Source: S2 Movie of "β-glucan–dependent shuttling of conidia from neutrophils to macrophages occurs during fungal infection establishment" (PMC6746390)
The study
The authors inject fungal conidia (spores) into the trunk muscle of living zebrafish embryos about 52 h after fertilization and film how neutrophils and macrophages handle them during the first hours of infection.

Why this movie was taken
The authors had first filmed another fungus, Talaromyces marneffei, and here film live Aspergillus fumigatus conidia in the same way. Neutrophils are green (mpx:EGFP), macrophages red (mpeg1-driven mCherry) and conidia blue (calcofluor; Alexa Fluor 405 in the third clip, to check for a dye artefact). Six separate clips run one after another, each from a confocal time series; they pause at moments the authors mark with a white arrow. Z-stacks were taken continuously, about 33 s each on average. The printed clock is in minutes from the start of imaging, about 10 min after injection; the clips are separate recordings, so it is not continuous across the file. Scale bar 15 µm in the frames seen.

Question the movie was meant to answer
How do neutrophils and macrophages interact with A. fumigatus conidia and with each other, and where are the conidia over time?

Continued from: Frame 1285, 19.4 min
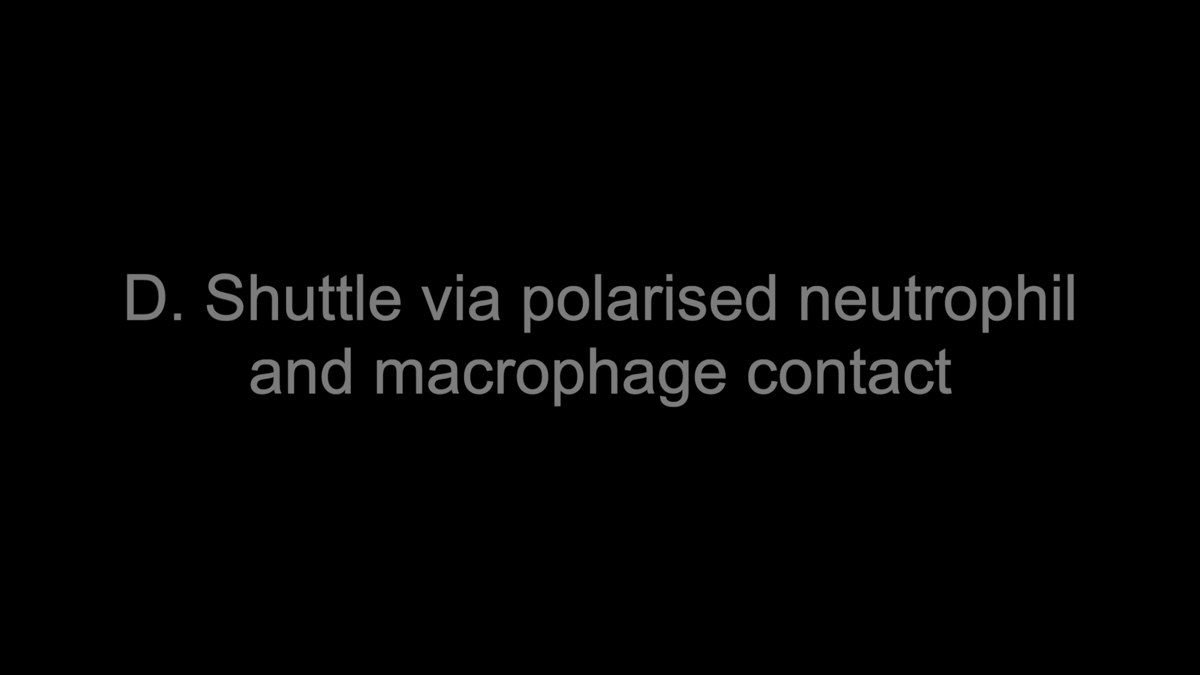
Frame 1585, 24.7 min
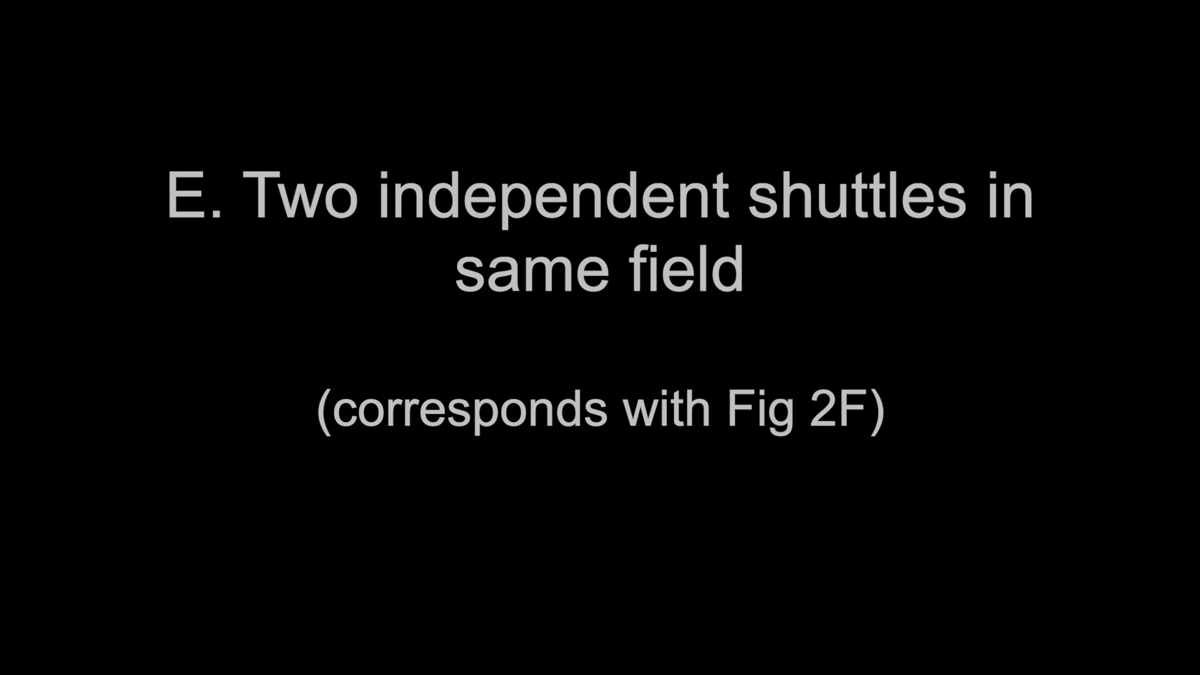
A macrophage reaches out and collects a conidium from the thin trailing end of a neutrophil, so both cells are polarised toward the contact. At 1 min on the printed clock, an elongated neutrophil carries a small calcofluor spot and presses one end onto a macrophage that already holds a spore. At 3–4 min it lies against that cell with its spore in the contact, then crawls off the opposite way, past a rounded, heavily loaded neutrophil. By the authors' arrow, 6 min, the spore sits at the tip of its narrow rear, about 5 µm from clear mCherry. At 7 min the macrophage's own process covers the spore and no neutrophil signal is left there; by 12 min calcofluor lies in the macrophage body, over 10 µm back.

The donor stays intact and motile, which favours release by a living cell over efferocytosis. The spore may have been briefly exposed or held by a thin tether.

Moving on, the donor covers another spore that had overlapped a lower macrophage. It shifts about 6 µm and lies without a visible host from about 12 min, so an attached spore can also be dislodged. The loaded neutrophil keeps its cargo.

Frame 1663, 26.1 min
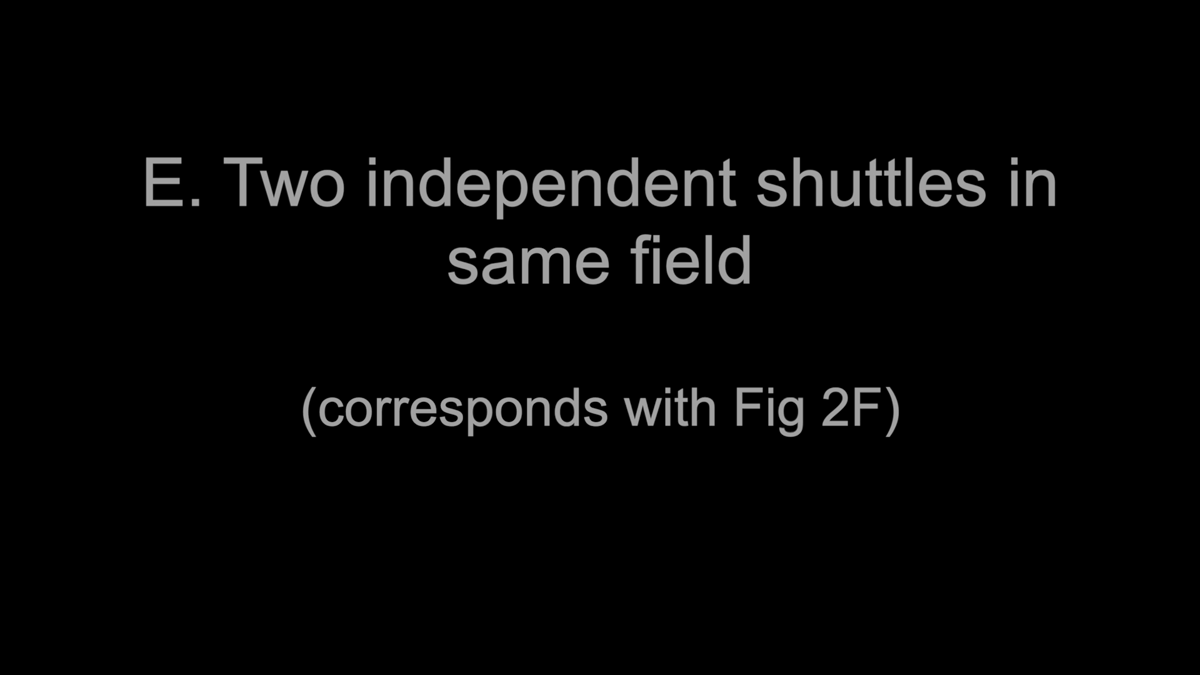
No phagocytes or conidia are in view, so the infection cannot be followed here. The title card, "Two independent shuttles in same field", opens a fifth recording with new cells and spores, and the macrophage that collected a spore by its own process is no longer followed.

The authors' wording claims that transfer can happen more than once in the same small patch of infected muscle. If the two events involve different neutrophils and different macrophages, release would be something several donors can do, rather than a quirk of one failing cell. If they share a donor or a recipient, that cell's state could explain both. Two nearby transfers could also reflect a common local cue, such as tissue damage or crowding, so "independent" needs separate cell pairs, and ideally separate times. Even then, a field chosen for display would not show how often transfer occurs.

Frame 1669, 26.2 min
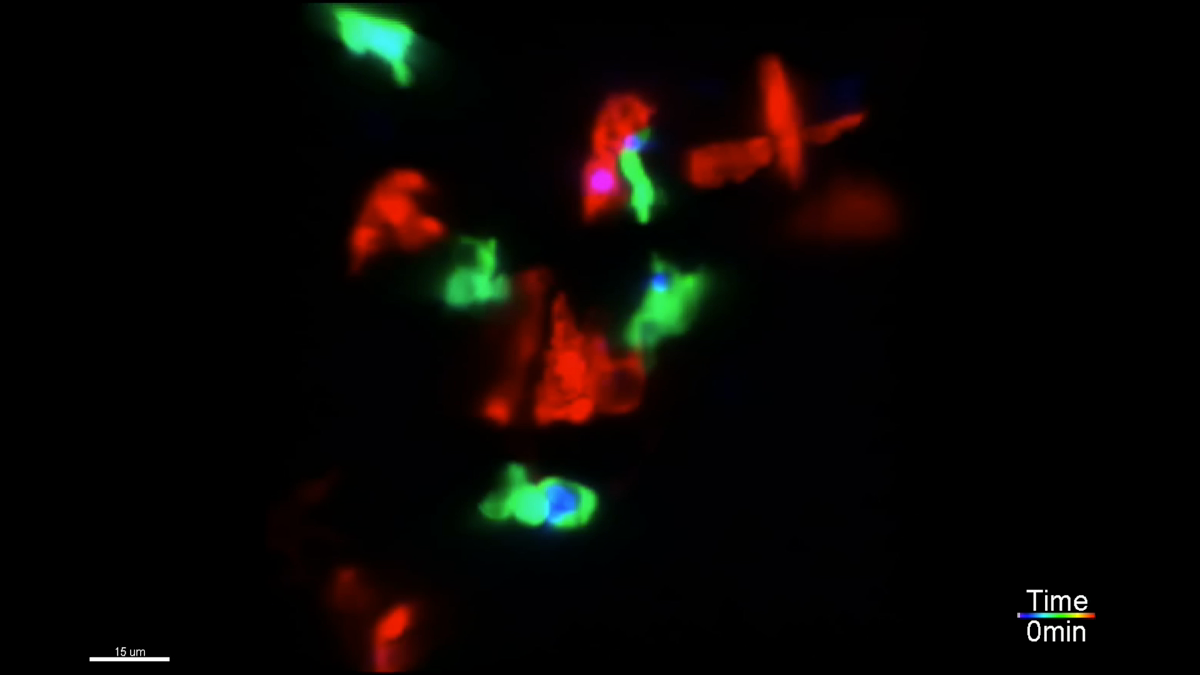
Conidia are already shared between both phagocyte types as this recording opens, and two separate neutrophil–macrophage pairs could become the promised transfers. In the upper pair, at 0 min on the printed clock, a slender neutrophil lies along a macrophage that already holds one calcofluor spot; a second spore sits at the neutrophil's tip, against the mCherry. It could be leaving the neutrophil, or be newly met by both cells. Below it, a broader neutrophil carries a spore near one end, while its opposite end nearly touches a central macrophage with no clear calcofluor. A handover there would require the spore or the cells to reposition.

A lower neutrophil surrounds label about 6–7 µm across, probably several clustered conidia, much like the loaded neutrophils that kept their cargo in earlier clips. Another neutrophil, to the left, shows no obvious spore. A single time point shows no transfer yet, and overlap may still be stacking in depth.

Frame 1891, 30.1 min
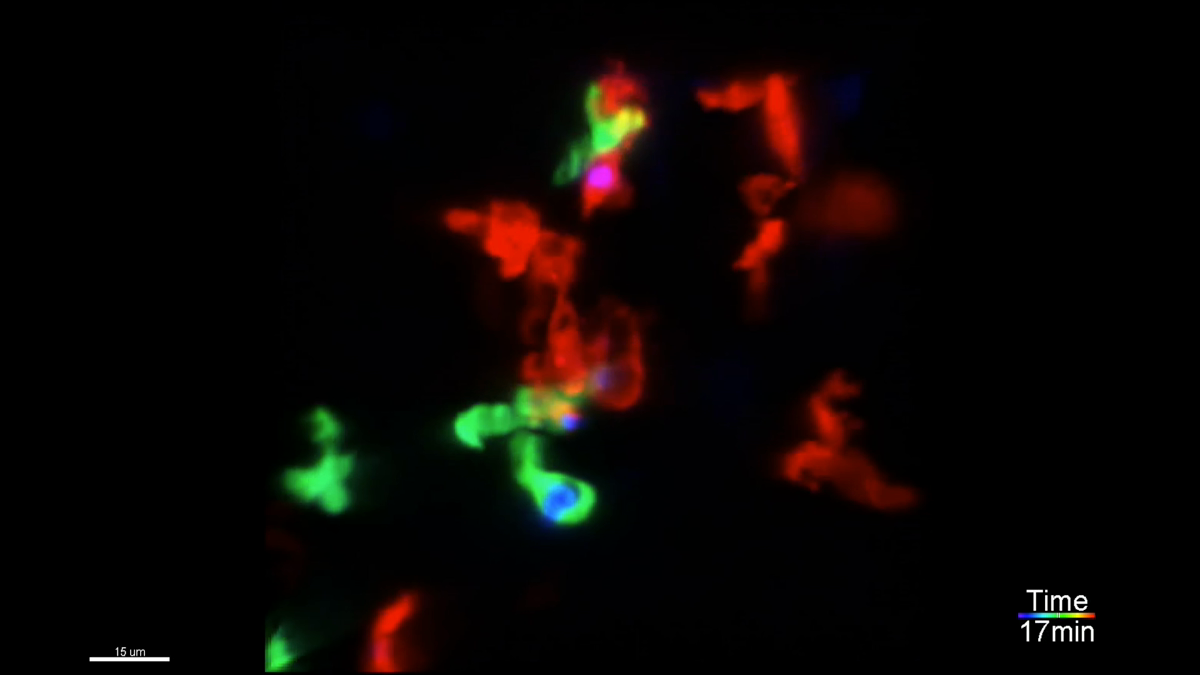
Two neutrophils drag conidia at their rear ends onto the same central macrophage mass, and the first has probably let go of its spore. The slender upper neutrophil left its macrophage by 4 min on the printed clock, taking the spore at its tip with it, so that was not a handover. It then crossed the central mass with the spore trailing against mCherry at 8–11 min, and pulled it clear at 13 min on a thin tail as its body moved down to the loaded neutrophil. By 14 min the spore lies with almost no mpx:EGFP just below the macrophages. At the authors' arrow, 16 min, it is still beside their edge; at 17 min mCherry and mpx:EGFP overlap next to it, so uptake is probably starting but not settled.

The broader neutrophil crosses the mass at 16 min with its spore at the very rear. At 17 min a faint spot overlaps a cup-shaped macrophage lobe, but it still lies at the end of the neutrophil's drawn-out mpx:EGFP, so it is probably being carried through rather than handed over. The heavily loaded neutrophil keeps its cargo.

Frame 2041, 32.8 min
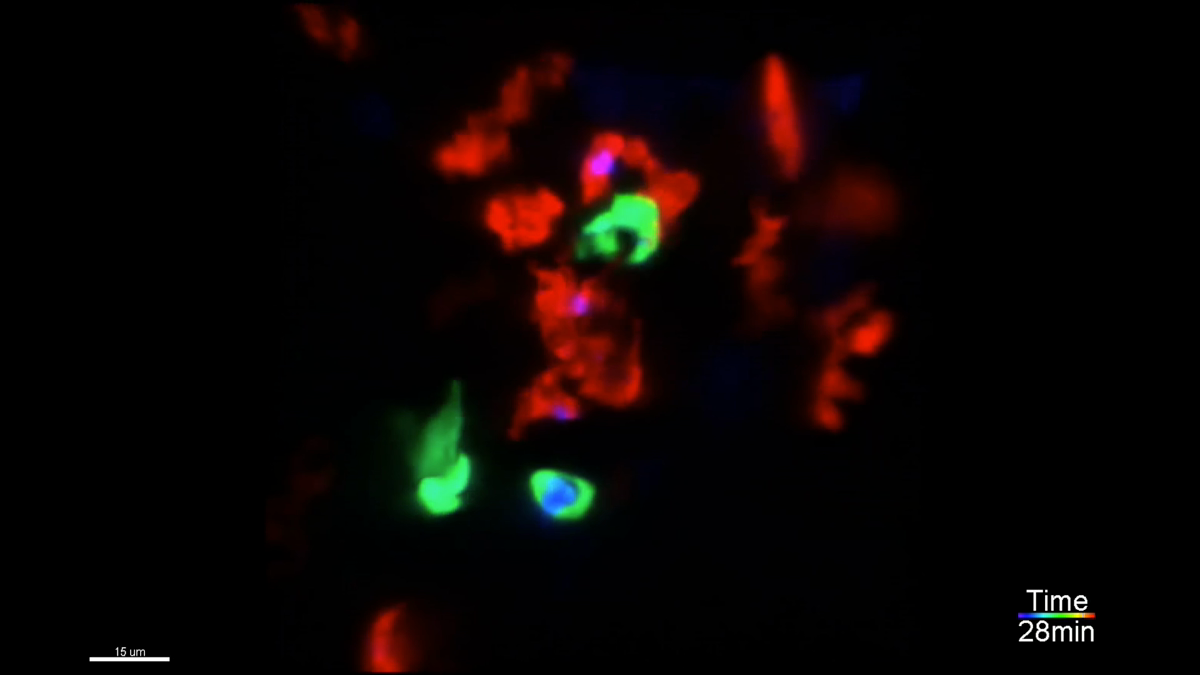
Both conidia are now with macrophages, handed over about ten minutes apart. The first spore, at the lower edge of the central mass, lies within mCherry by 18 min on the printed clock and stays there to 28 min, so that uptake is settled. The second is not left in the cup-shaped lobe: by 19–20 min the cup is empty, and the spore trails at the tip of the broader neutrophil's thin rear as that cell crawls away.

The rear then draws up toward another macrophage by 23 min. Two neutrophils overlap there, and at 24 min the spore lies between them; from then on it sits at the rear of the one that crosses the upper part of the central mass. Either the carrier doubled back or the spore changed neutrophils. At the arrow, 27 min, this cell has stretched away, its narrow tail still touching the spore within mCherry; by 28 min it has detached intact. This supports rear-end release, probably with the macrophage gripping the spore, over efferocytosis. The mass may contain several macrophages, so a shared recipient is uncertain. The heavily loaded neutrophil keeps its cargo.

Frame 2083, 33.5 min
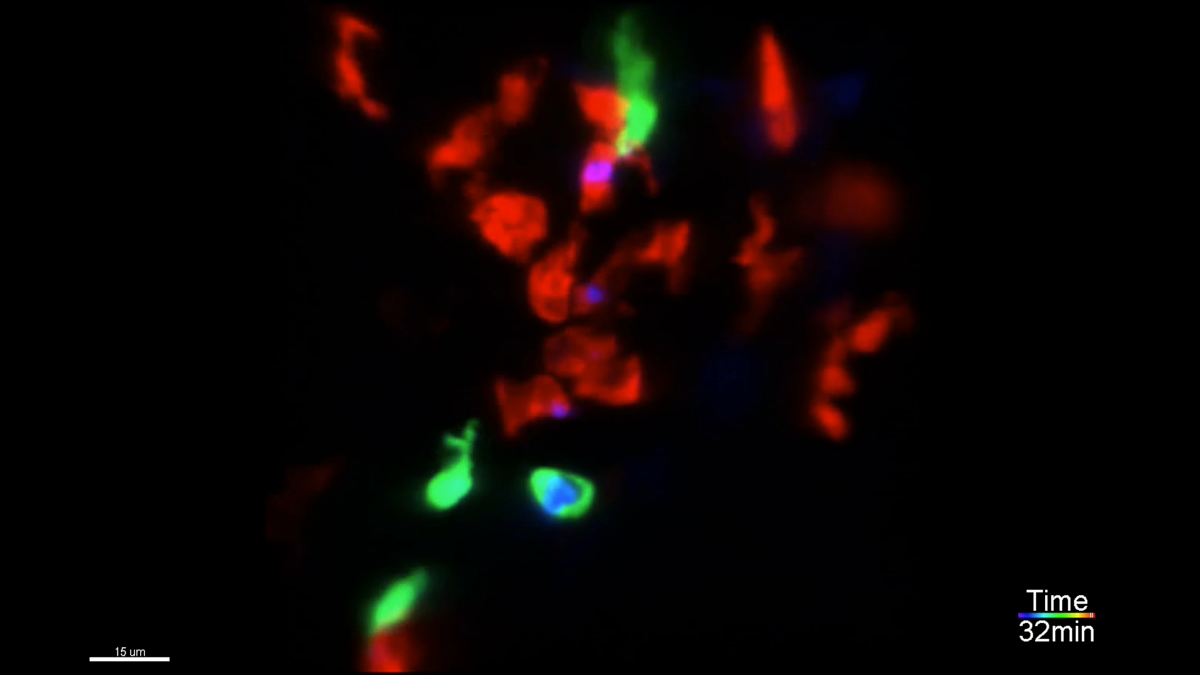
The clustered macrophages separate enough to show that the two transferred conidia probably went to different cells, which supports the authors' "independent" and makes the shared recipient I raised earlier less likely. From 29 to 32 min on the printed clock, a macrophage stretches out of the central mass and most of its mCherry shifts about 20 µm from the second spore, which stays at the thin end left behind. The first spore remains in the lower macrophage, now divided from the rest by a dark gap. The narrow link to the second spore could still be two cells overlapping in depth.

The second donor squeezes past the upper macrophage at 30 min and is still pressed against it at 32 min, intact and motile, again unlike a cell being cleared by efferocytosis. That macrophage keeps its own spore, so such contact does not reverse possession. Two overlapping neutrophils part below, one reaching another macrophage without visible cargo, while the heavily loaded neutrophil neither moves nor releases its spores.

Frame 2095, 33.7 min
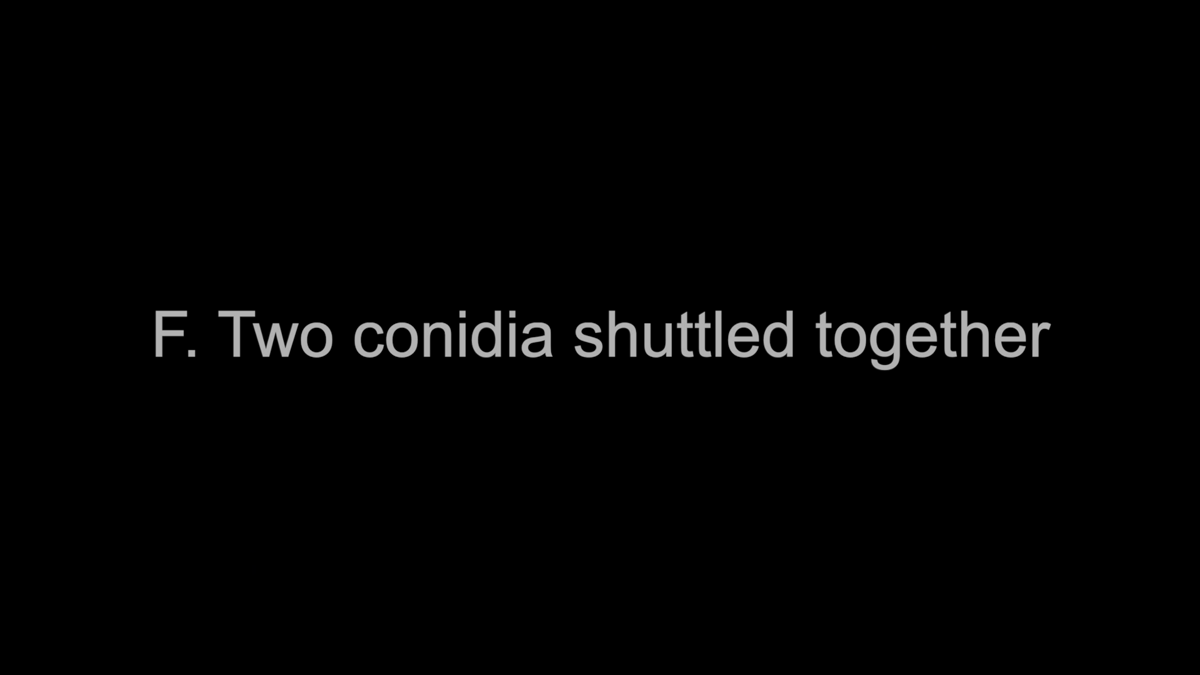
Both transferred conidia are still with macrophages as the fifth recording ends at 33 min on the printed clock, so the handovers have lasted about 6 and 15 min or more. The lower macrophage has drawn closer to its neighbour without giving up its spore, and the heavily loaded neutrophil still keeps its cargo. The second donor remains pressed against the upper macrophage, which keeps its own spore. Another neutrophil pulls back a thin process, probably after sampling.

The title card, "Two conidia shuttled together", opens the last recording with new cells, none yet visible. If one neutrophil gives up both spores at one contact, they may share a phagosome or be released as a clump; two phagosomes let go in quick succession could look the same. That would contrast with the second clip, where one spore moved while another stayed behind.

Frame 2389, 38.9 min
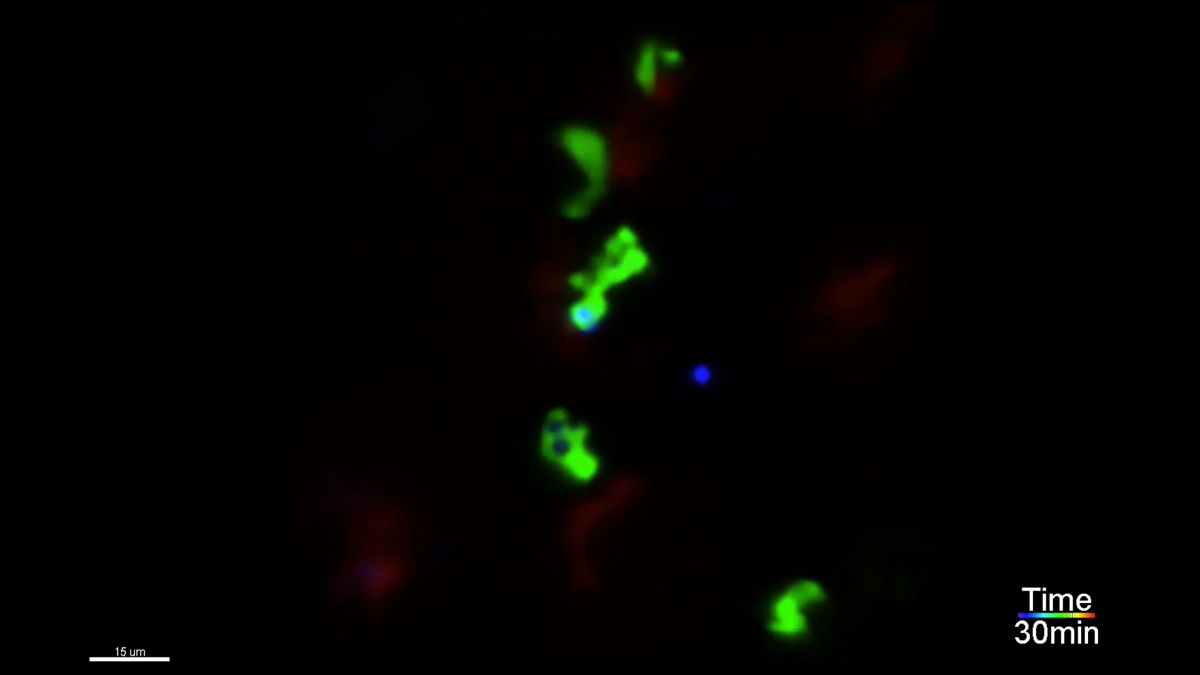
Two neutrophils each hold a pair of conidia through 30 min on the printed clock, and neither has handed them over yet. In the lower cell the spores sit in two separate, rounded spaces that exclude mpx:EGFP, which supports engulfment in phagosomes rather than stacking in depth. The upper neutrophil keeps its pair packed in a knob joined to the cell body by a narrow neck from the start to about 25 min. Then the body stretches away, and by 30 min the pair lies about 10 µm from its place at 16 min, at the end opposite the reaching front and so probably the rear. The spores are carried as a unit, perhaps in one phagosome or two adjoining ones.

Faint mCherry slips between the two neutrophils from about 12 min and borders the knob at 15–18 min without taking the spores. From 23 min it also appears on the far side of the upper neutrophil, and by 27–30 min it adjoins the spore-bearing end, so a macrophage is probably closing in. Another neutrophil touches the lone conidium at 16 min and is off it a minute later without taking it, so contact does not ensure uptake either.

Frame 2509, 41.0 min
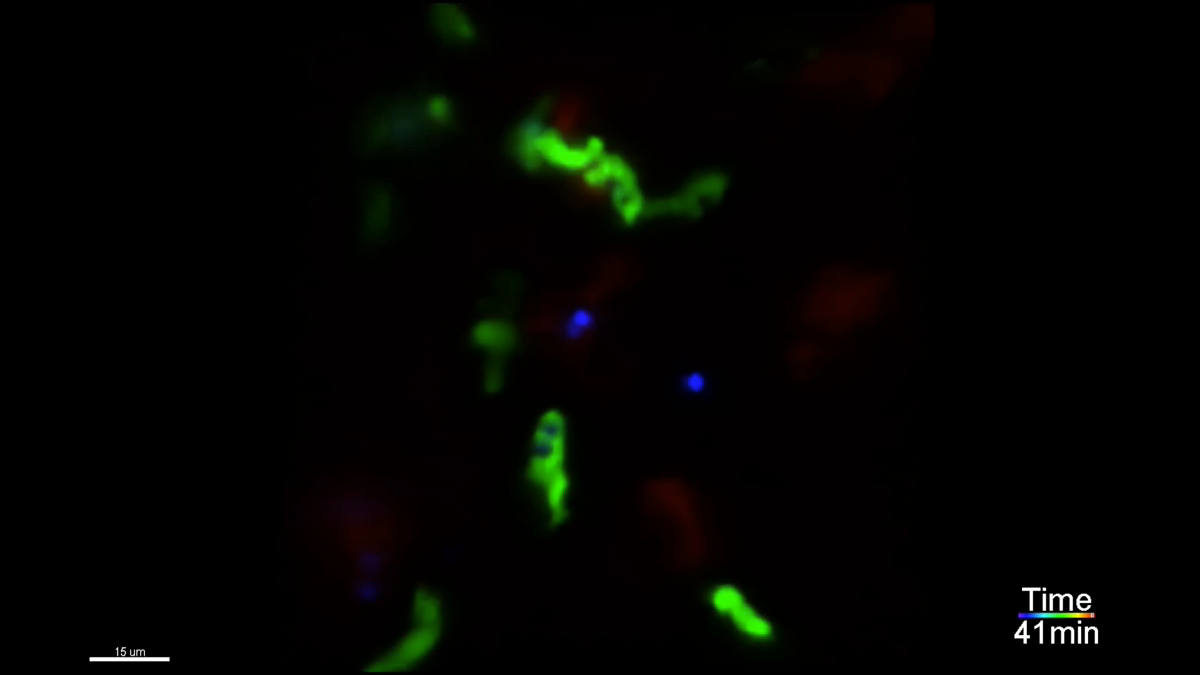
The upper neutrophil gives up both conidia at one contact, one just after the other, and they probably pass to the same macrophage. The lower spore emerges first: at the authors' arrow, 32 min on the printed clock, it already protrudes beyond mpx:EGFP, and by 34 min it is clear of it. The upper spore stays at the neutrophil's tip until 36 min and is free by 37 min. The donor then detaches quickly and has moved well away by 39 min, intact and motile, which again favours rear-end release over efferocytosis.

The spores never part for long. At 34–36 min their centres are about 4 µm apart, one at the neutrophil's tip and one within faint mCherry; from 37 min they lie together again and turn as a pair. A macrophage has probably engulfed both, though the dim signal leaves its outline uncertain. The spores may be stuck together or held in linked membrane, but two phagosomes released in turn to one recipient could look much the same.

The lower neutrophil keeps its pair in separate spaces while changing shape, so holding two spores does not itself trigger release. The lone conidium remains without a visible host.

